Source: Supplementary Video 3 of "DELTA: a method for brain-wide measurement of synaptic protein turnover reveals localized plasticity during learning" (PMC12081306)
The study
The authors inject fluorescent Janelia Fluor HaloTag ligand dyes into mice to label HaloTag-fused proteins in the brain and estimate protein lifetime. This requires knowing how injected dye enters and leaves the brain.

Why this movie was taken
It is part of the tests of dye delivery. A C57BL/6J mouse (wild type, no HaloTag protein described) with a carotid artery catheter and a cranial window received dye from a pump, first at 20 µl/min and then at 40 µl/min. The related figure names the dye as JF669-HTL (far-red). Single greyscale view by wide-field fluorescence, 0.2 s exposure; brighter means more dye fluorescence. The round area is the cranial window. The printed clock runs from 0 to 233 s; the time of the rate change is not stated. No scale bar is visible in the frames supplied.

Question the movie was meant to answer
How does dye fluorescence in the brain change during infusion, and how does this depend on infusion rate?

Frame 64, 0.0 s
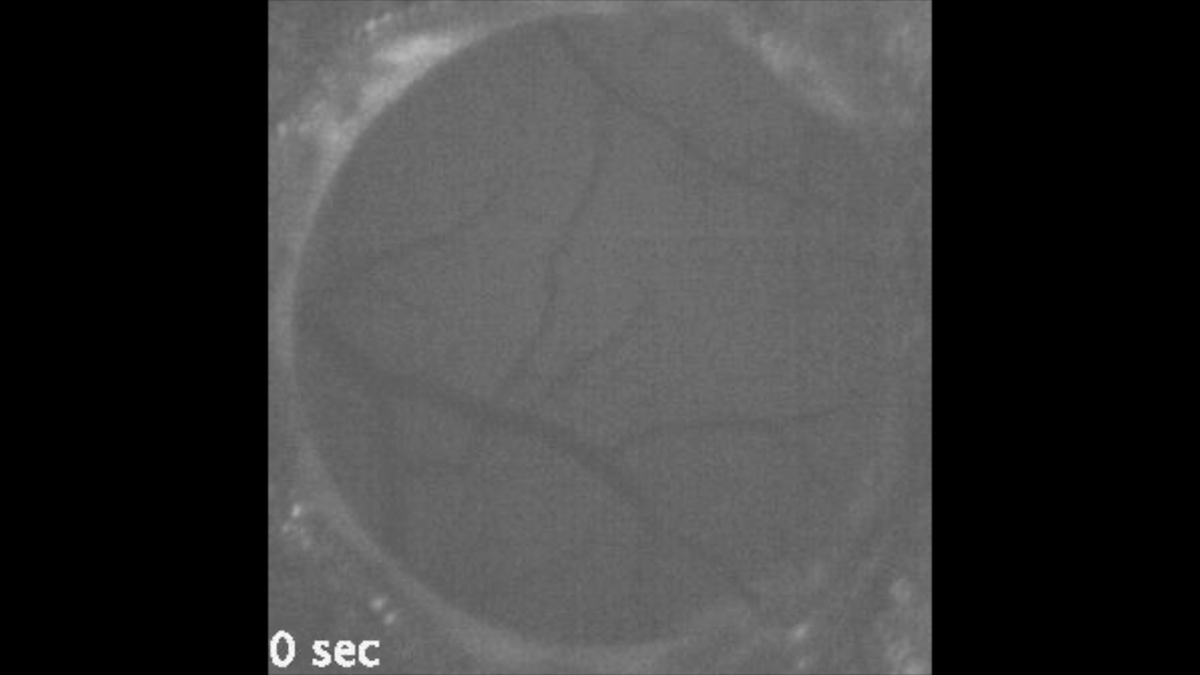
The mouse's cerebral cortex lies under the window, crossed by branching pial vessels that feed and drain the capillaries below. Dye from the carotid catheter should mix with arterial blood and reach these capillaries within seconds, if the catheterised side supplies this cortex. There, endothelial cells joined by tight junctions form the blood-brain barrier, so a small dye such as JF669-HTL must cross their membranes to enter tissue. Dye bound to plasma proteins, or pumped back out by endothelial transporters, would enter less readily. Because this wild-type brain has no described HaloTag protein to capture the ligand covalently, the signal should mainly follow free or nonspecifically held dye, balanced between delivery, entry and washout. Doubling the pump rate asks whether delivery limits that balance: at steady blood flow, a faster infusion should raise the arterial dye concentration.

At present the cortex shows only a dim, nearly uniform baseline, and the vessels stand out as darker branches, so their blood carries no detectable excess of dye. Haemoglobin absorption probably makes them darker than the parenchyma. The brighter rim outside the window is probably autofluorescence or scatter from bone and cement, already present without visible vascular dye. One frame cannot tell whether the pump has started.

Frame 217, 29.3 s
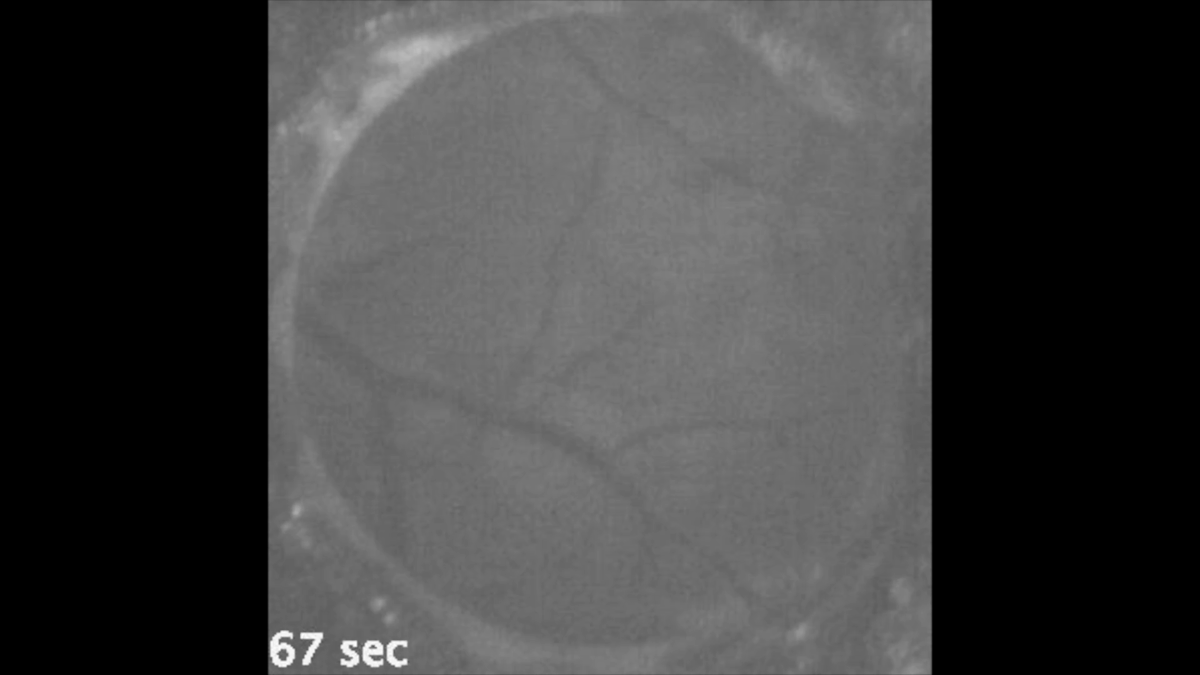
The cortex has begun to take up dye, first almost everywhere and then unevenly. Over the first 20 s on the printed clock all of the cortex brightens a little, including tissue that later lags, and by 67 s the middle of the window and the tissue beside the large vessel have gained about twice as much as the territory beyond a thin pial vessel. Bone well away from the window hardly changes, which argues against a general drift in illumination. The rise starts within the first 10 s, so dye is already arriving at the slower rate named in the opening title, but no bright front sweeps across the cortex.

The thin pial vessels lose a little contrast in those first seconds, and one short segment in the lagging territory, dark at the start, becomes as bright as its surroundings. Dye is probably entering their blood and offsetting absorption by haemoglobin. The large trunk keeps its contrast against tissue, as a vein fed by blood that has lost dye or been diluted might. Elsewhere the signal probably builds up in the capillary bed and in tissue beyond the endothelium, which wide-field imaging cannot separate. The patchiness probably reflects uneven arterial delivery, perhaps because infused dye mixes incompletely with carotid blood.

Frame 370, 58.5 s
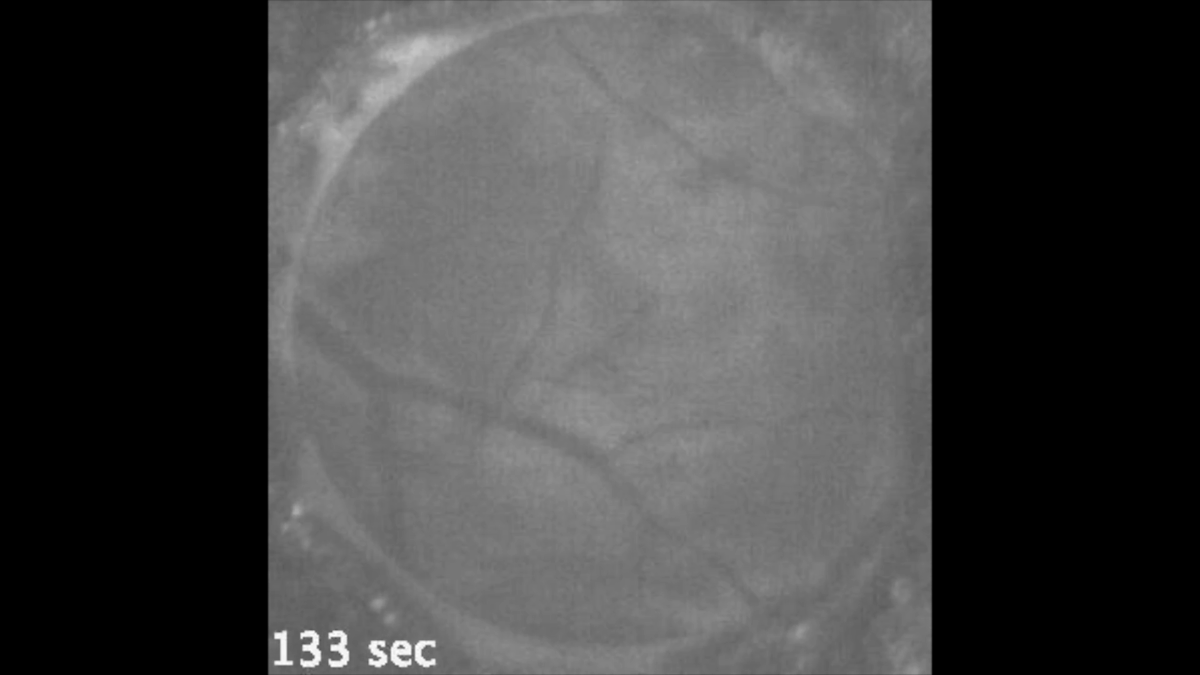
The cortex keeps accumulating dye, and uptake is becoming more regional. Between 67 and 133 s the parenchyma brightens at a nearly constant pace, most strongly in the central patch and beside the large trunk, with weaker patches emerging near the window's edge. The territory beyond the thin pial vessel gains about half as much as the central patch. The window's bright rim rises too, less than the patches, while bone farther out barely changes, so dye or its scattered glow reaches the rim.

The patches strengthen in place rather than sweeping across the cortex, and one stops near the thin pial vessel. This fits stable differences in supply between arterial territories, perhaps maintained by dye streaming unevenly from the catheter; local differences in capillary density or barrier entry could contribute. Diffusion over a minute probably spans a few hundred micrometres at most, too little to even out broad territories.

The pial trunks now contrast more with the tissue, so dye seems to be gathering in the capillary bed and parenchyma. The short vessel segment in the dimmer territory has moved the other way and now shines slightly brighter than its surroundings, so it probably carries dye-laden arterial blood. Haemoglobin could hide some dye in the trunks, so crossing of the barrier remains likely rather than proven.

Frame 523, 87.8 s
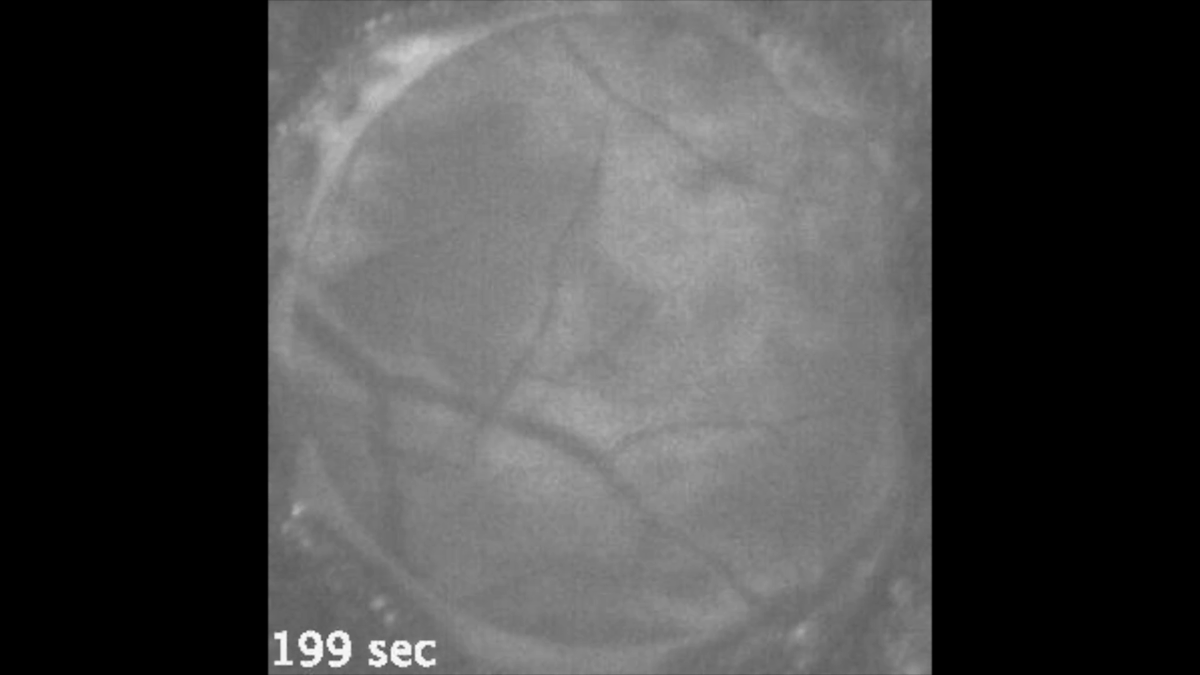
The cortex continues to gain dye where it was already gaining it, so regional differences widen. Between 133 and 199 s the central patch and the tissue flanking the large trunk brighten gradually, patches near the window's edge become clearer, and the broad territory beyond the thin pial vessel also brightens, at about half the pace of the central patch.

That slower territory is informative. Recirculating dye should be well mixed and reach all perfused cortex, so it, together with scattered glow, can account for no more than the slower territory's gain. The extra gain in the bright patches more likely comes from dye extracted on its first pass from the carotid. Capillary blood is replaced within seconds, so a climb lasting minutes fits retention in endothelium or parenchyma, although steadily rising arterial dye could also produce it.

The signal shows no plateau in either territory, so entry still exceeds washout. The ratio between territories stays nearly constant, as expected if each receives a fixed share of the dye; streaming of poorly mixed dye remains a plausible cause.

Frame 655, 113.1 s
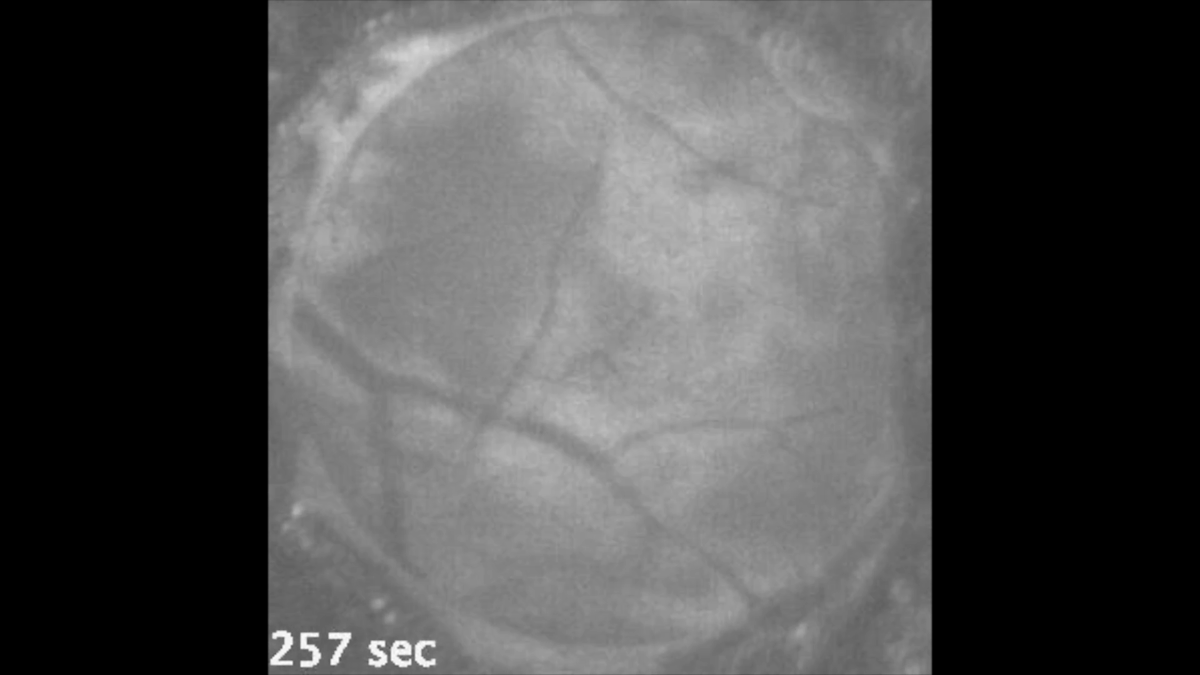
The cortex is still loading dye, with no sign of saturation. Between 199 and 257 s on the printed clock, the central patch and the tissue flanking the large trunk brighten at about the same pace as before, or slightly faster. The broad territory beyond the thin vessel gains about half as much, so uptake is rising everywhere while the border between territories stays put.

The persistent border suggests another explanation besides streaming: the slower cortex may receive blood carrying less dye, from the opposite carotid or the basilar artery through the circle of Willis, with the border marking a watershed. Poor perfusion there is also possible, and this dye signal cannot separate these options.

Pial trunks remain dark and stand out more as the tissue around them brightens. The short vessel segment in the slower territory does the opposite and is now clearly brighter than its surroundings, which fits a small artery carrying dye. That would mean the slower territory has some direct supply from the infused blood.

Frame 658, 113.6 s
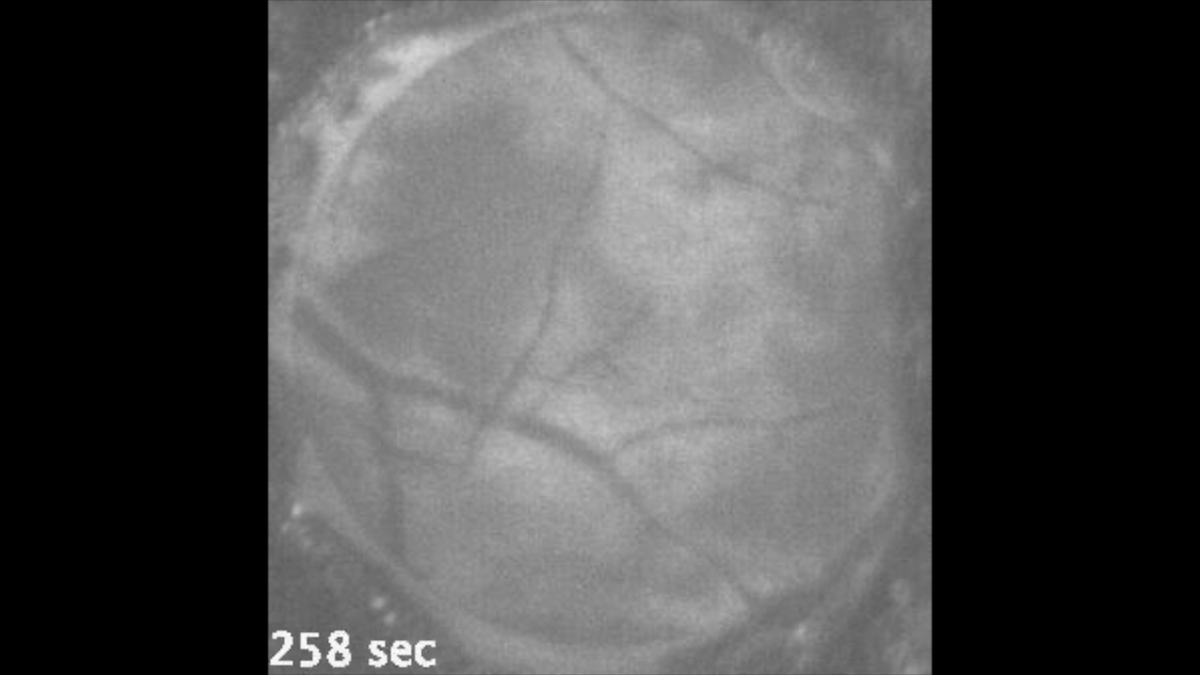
The cortex shows no change in dye loading that can be trusted over this one second of the printed clock (257 to 258 s). Part of the image brightens abruptly, but the brightening has a straight edge that cuts across vessels and territories alike, so it reports a brief flicker in illumination or camera readout rather than dye. Above that edge the central patch gains about what the steady climb predicts, the territory beyond the thin vessel stays dimmer, and the pial trunks stay dark.

In other work, blood crosses a cortical capillary bed in roughly a second, so a sudden large change in arterial dye could begin to show on this timescale, but it would follow vessels and their territories. None does, which fits a slowly filling pool, although the interval is too short to measure uptake.

Fine dark branches above the trunk, and a link between vessels below it, look different without any movement of the cortex. Vessels are unlikely to remodel this fast, so noise or video compression is the likelier cause.

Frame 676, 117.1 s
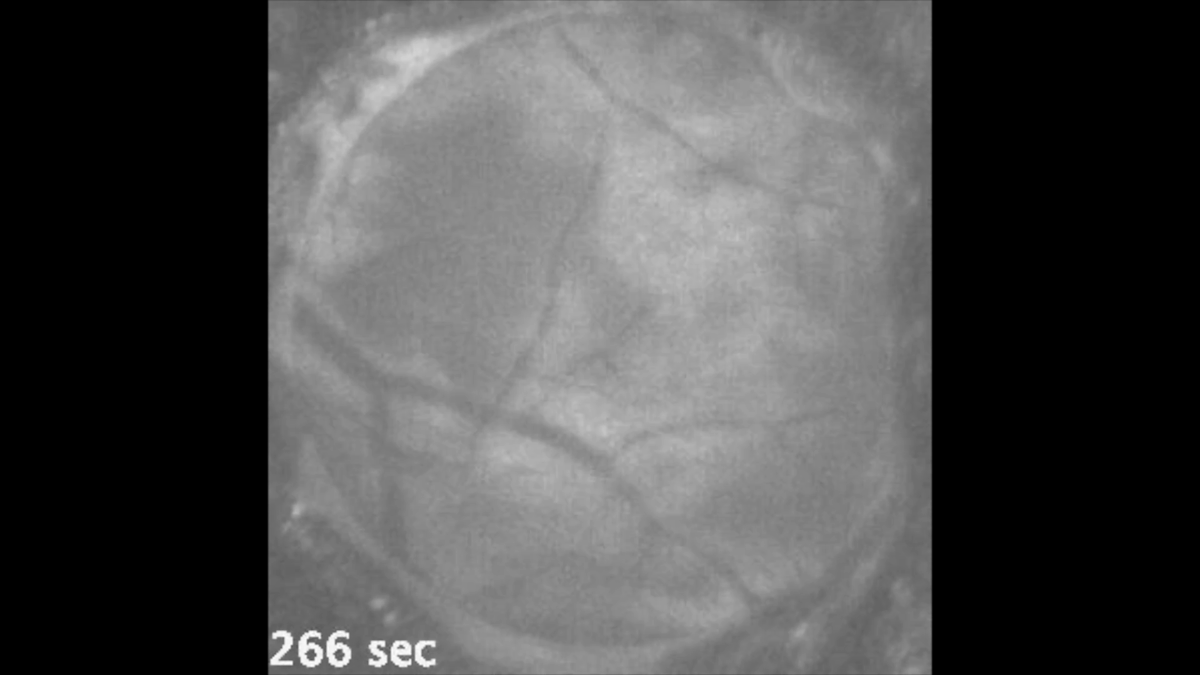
The cortex keeps loading dye slowly over these eight seconds. The central patch and the tissue flanking the large trunk are marginally brighter at the end than before the brief imaging flicker at 258 s, by about the amount the earlier pace predicts, and the territory beyond the thin vessel gains about half that. The border between them does not move, and nothing suggests a plateau by the time this recording stops.

Eight seconds probably spans several capillary transits, so a large step in arterial dye should have begun to show if most of the signal came from dye in flowing blood. None appears, so either arterial dye was steady or most of the signal sits in a slower pool in endothelium or parenchyma.

The steady border fits a fixed supply boundary somewhat better than fluctuating mixing in the carotid, although stable streaming could also hold it in place. Fine branches near the trunk fade and return without a consistent trend, which supports an imaging cause rather than vessel remodelling.

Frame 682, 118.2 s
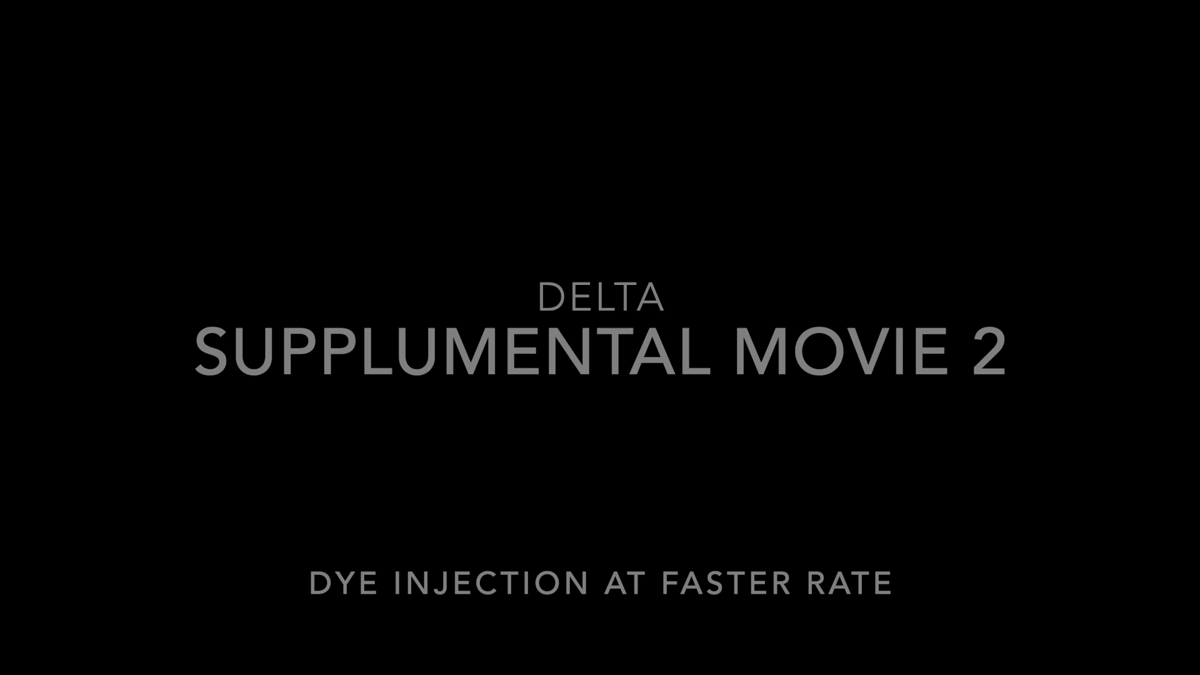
No cortex is visible now, so this interval says nothing about dye uptake or washout. The title announces injection at a faster rate, which confirms that the cortex recorded up to 266 s was loading at the slower 20 µl/min throughout. Its nearly constant rise, about twice as fast in the central patch as in the territory beyond the thin vessel, therefore belongs to a single pump rate.

That slow, patchy rise still fits a low, steady arterial supply with gradual retention in endothelium or parenchyma. If delivery limits uptake, the cortex should brighten more steeply at the faster rate. If the two territories keep the same ratio, each probably receives a fixed share of the infused dye, whereas dye spreading preferentially into the slower cortex would favour better mixing or a shifted watershed. The starting brightness will matter too, because dye left from the first infusion could add to the second, and so will the smallest arteries, whose brightness should show whether dye is still in their blood.

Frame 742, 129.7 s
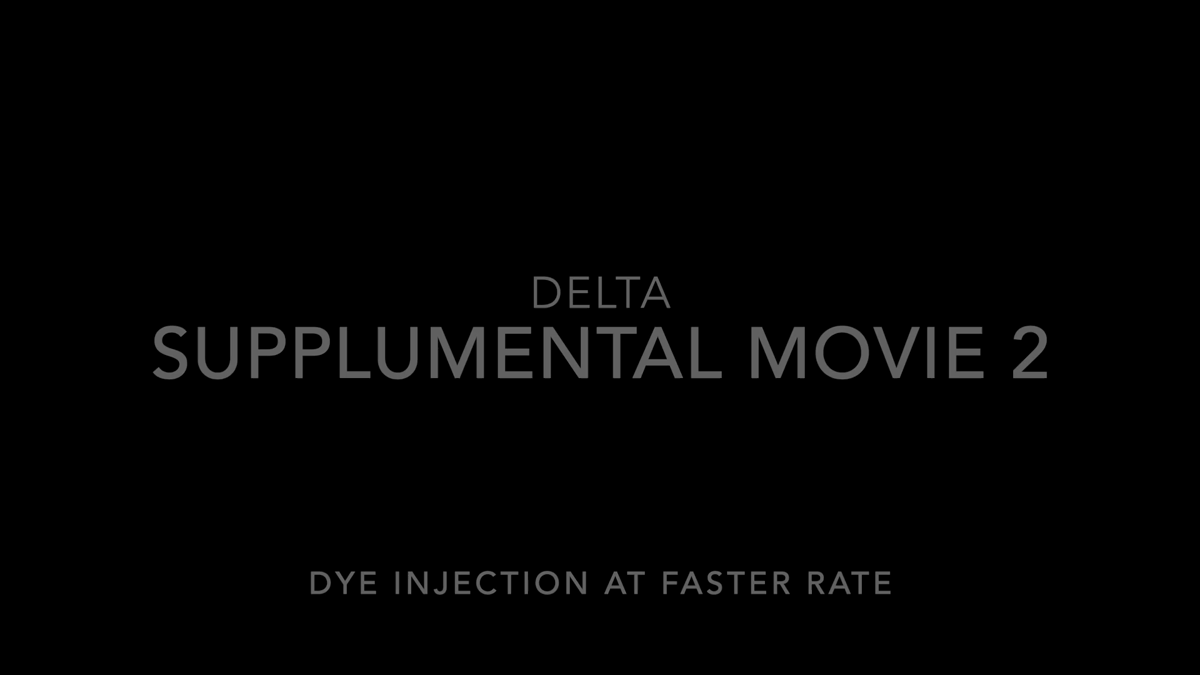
The cortex is still out of view behind the title, so nothing here shows whether dye kept entering, washed out or held steady. No printed clock runs either, so the biological gap between the two infusions is unknown, and the length of the title cannot be used as washout time.

What matters next is how the rate of rise scales. If uptake is passive and proportional to arterial dye, doubling the pump rate should roughly double the slope in the territory already supplied. A much larger increase would suggest something nonlinear, such as plasma protein binding or endothelial efflux becoming saturated, or the faster stream reaching more of the carotid's branches. Little increase would point to a limit at the barrier or in the tissue instead. These are predictions; this interval supports none of them over the others.

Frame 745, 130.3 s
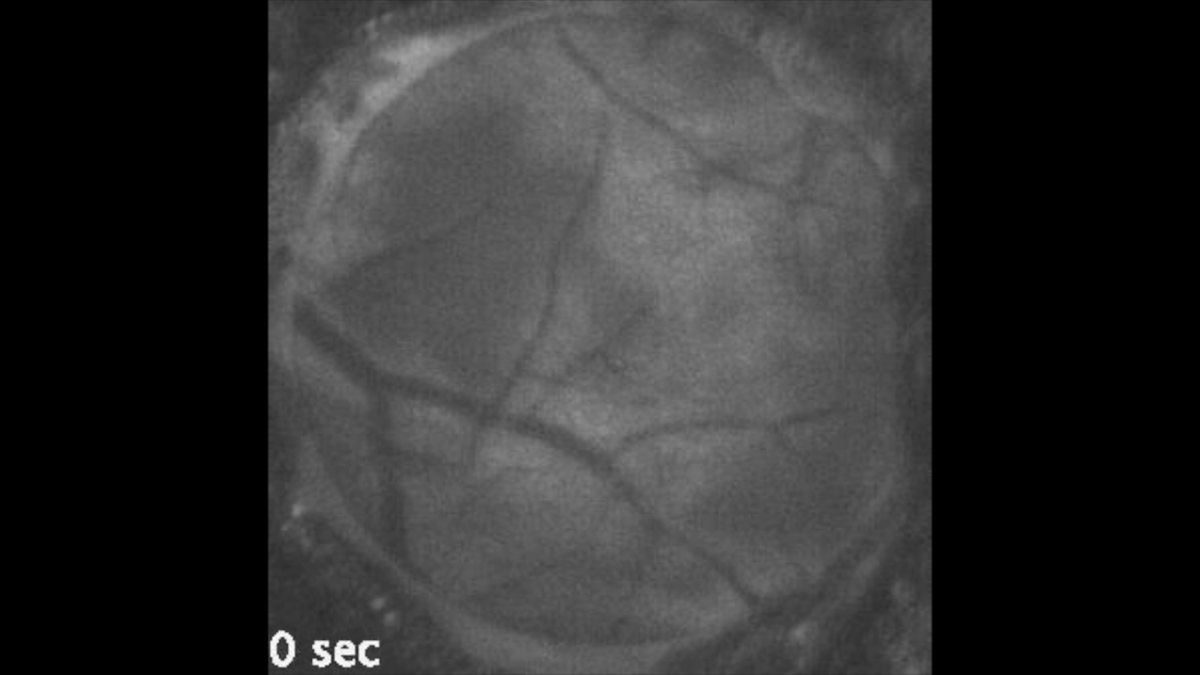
The cortex enters the faster infusion already carrying a regional dye pattern, not the nearly uniform baseline it had before the first. With the printed clock reset to 0, the central patch and the tissue flanking the large trunk are brighter than the territory beyond the thin vessel, and the pial trunks are still dark. This is the pattern left by the slower infusion, with its border in the same place and the displayed difference between territories almost as large. The whole image is darker, but bone outside the window has darkened by about the same amount, so this is mostly a change in display or illumination rather than washout.

The small vessels have changed differently. The short segment that had become brighter than its surroundings has lost that excess, and the thin pial vessels are slightly darker against their neighbours, while the large trunk keeps its contrast. Dye has therefore probably left arterial blood, as it would within seconds of the pump stopping. Tissue that keeps its dye while arteries lose theirs argues for retention outside arterial blood, in endothelium or parenchyma. The gap is unknown and the display has changed, so I cannot judge how much tissue dye washed out.

